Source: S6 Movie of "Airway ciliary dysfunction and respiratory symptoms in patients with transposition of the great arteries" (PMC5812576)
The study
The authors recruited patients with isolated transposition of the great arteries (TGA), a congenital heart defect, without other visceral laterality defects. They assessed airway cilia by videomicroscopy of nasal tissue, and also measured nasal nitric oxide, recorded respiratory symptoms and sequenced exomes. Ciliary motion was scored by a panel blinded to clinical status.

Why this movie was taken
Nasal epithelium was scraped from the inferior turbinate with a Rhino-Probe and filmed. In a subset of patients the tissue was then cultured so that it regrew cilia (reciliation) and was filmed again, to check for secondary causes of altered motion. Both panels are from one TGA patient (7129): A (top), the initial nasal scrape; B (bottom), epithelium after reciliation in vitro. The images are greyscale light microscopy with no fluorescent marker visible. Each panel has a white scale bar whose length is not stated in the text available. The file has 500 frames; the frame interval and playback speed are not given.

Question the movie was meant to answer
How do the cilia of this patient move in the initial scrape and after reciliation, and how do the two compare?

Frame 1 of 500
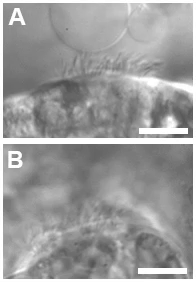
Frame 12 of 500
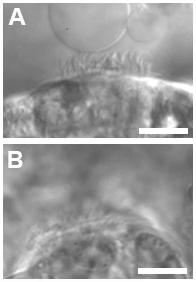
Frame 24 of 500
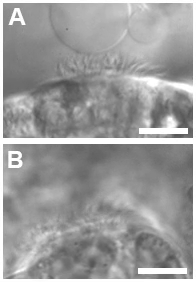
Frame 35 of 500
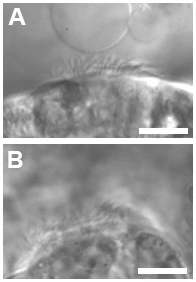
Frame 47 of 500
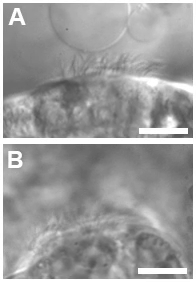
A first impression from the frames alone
The slower, less regular cilia lie under the sphere, while the fast regular group beats in open fluid. The large sphere stays just above the tips of the inner and mid-row cilia throughout, and its lowest point lies over the inner half of the row. The outer cilia swing out from under it into clear fluid. Beat length follows the same layout in my notes: about 46 frames in the outer group, 53-68 at mid-row, and roughly 65-80 with reduced motion at the far inner end. Airway cilia are known to slow under higher viscous load, and a nearby body raises drag and can touch the tips. The sphere could therefore explain part of the apparent dyskinesia without any axonemal or genetic defect. The notes treated it only as a passive object that rocks slightly. The correlation comes from one field, and the sphere may be nearer or farther in depth than it looks, so causation is a guess.

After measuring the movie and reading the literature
Overlying sphere does not explain slow cilia
In one field of nasal cilia the beat slows along the row in about three zones, but within that field the slowing does not track closeness to the round body above, so that body is probably not the main cause, although no film without it was available to prove this.

The deciding experiment, filming these cilia with the sphere removed, does not exist, and its depth was not measured. What follows is one field with one sphere and about three rate zones.

The rate difference is real. Outer cilia beat every 46 frames, middle ones about 58, far inner ones about 73. The fast rhythm is steady; the slower two overlap and wander. Motion at the inner end is only modestly weaker.

The sphere's position fits less well. It spans columns 49-130, and the fast group starts at column 106, beneath its outer half. A smaller round body lies over the remaining fast cilia in projection (rough fit). So the fast group is not clearly in open fluid.

If closeness set the rate, cilia equally far from the rim on either side should match. In 11 of 16 such pairs the inner member is more than 20% slower; the five that agree all lie near the lowest point, in the middle zone. Half-length recordings give 8 and 10 of 16. Neighbouring pairs are not independent. On the inner side the farther cilia are slower, the reverse of drag. Closeness and rate correlate over the row, but the link nearly vanishes once position is allowed for (0.06).

The sphere rocks at the fast group's rhythm, most above that group, and the inner cilia predict its motion no better than chance. The fast cilia therefore seem coupled to the sphere and still stay fast.

Three results go against me. The middle zone sits almost symmetrically beneath the lowest point. The spread of rates, with 12 of 27 columns off the median, exceeds that in sphere-free panel B (5 of 30) and the healthy control (3 of 58). The fields with more spread, S4 and S7A, come from patients scored abnormal and are poorly peaked. I therefore no longer say such a spread is ordinary in normal fields.

The paper scores patient 7129 normal in both panels, so there was no scored dyskinesia to explain. None of the text, figures and supplements I opened mentions the sphere.

Stable rate patches are known from zebrafish nose (PMC9940908). Viscous load slows human cultures by about 9-17% (PMC5153504), less than the 37% here, but isolated cilia can slow that much (PMC6197291).

I judge tissue differences, intrinsic or from scraping, the main cause at about 70%, the sphere at about 10%, and the rest unknown. Mechanism is untested. The finding is of modest interest: one short field can hold several rates and still be scored normal.

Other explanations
1. Sphere drag or contact as main cause: about 10%. FOR: raw gap-period correlation; tips of the 58-frame zone reach the rim; that zone is centred on the lowest point; spread is larger than in panel B and the control. AGAINST: matched gap 11 of 16; inner-side trend reversed; the fast group moves the sphere and lies partly under it and the smaller body. Size of effect: 73 and 17% (20% dextran, 73 cP) or about 9% (10%, 14.4 cP) CBF loss in human adenoid cultures (PMC5153504) against 37% lower rate here (46 to 73 frames); isolated cilia do fall from 4.9 to 3.0 Hz at 15 cP (PMC6197291), so size alone does not exclude it. A partial contribution to the middle zone: about 25%.
2. Scrape damage or rundown at the inner end: about 25% (counted above). FOR: slowing along x, lower SD at the end. AGAINST: one sharp step rather than a smooth gradient.
3. Beating out of the image plane: can lower apparent amplitude, not the period. Not tested.
4. Genetic dyskinesia: about 3%; the paper scores both panels normal. One blinded panel score does not exclude local defects.

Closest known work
Nearest: PMC9940908 (opened), zebrafish nose: beat rate is heterogeneous in stable patches, a cell's rate matches its patch, synchrony is local. Same: discrete rate zones in one epithelium. Differs: fish, in vivo, no overlying body. Left as new: only this one human scrape and the matched-gap comparison under a chance sphere. PMC5510807 (opened): human nasal brushings, only intact edges over 50 um and devoid of mucus analysed; does not test load. PMC5153504 (opened): human adenoid cultures slow modestly in dextran; bulk viscosity. PMC6197291 (opened): isolated mouse tracheal cilia slow at 15 cP; single demembranated cilia. PMC4518617 and PMC5510810: seen in search, not opened. No paper on a bleb or detached cell slowing airway cilia was found in one targeted search.

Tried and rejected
Raw gap-period correlation: confounded with position, replaced by matched pairs and partial correlation. Varying tip height is not an independent check, because mirrored pairs keep equal gaps. The automatic tip finder locks on to the sphere rim at x 78-104 (negative gaps), so a nominal tip height was used. My earlier use of panel B and S4 as proof that such a spread is ordinary is withdrawn: panel B's spread is smaller and S4 is noisy and covered. S5 and S7B rates are dominated by drift of up to 7 px. Shifted nulls for predicting sphere motion are high because the signals are periodic, so only the contrast between zones is used. No conversion to Hz: frame interval unknown.

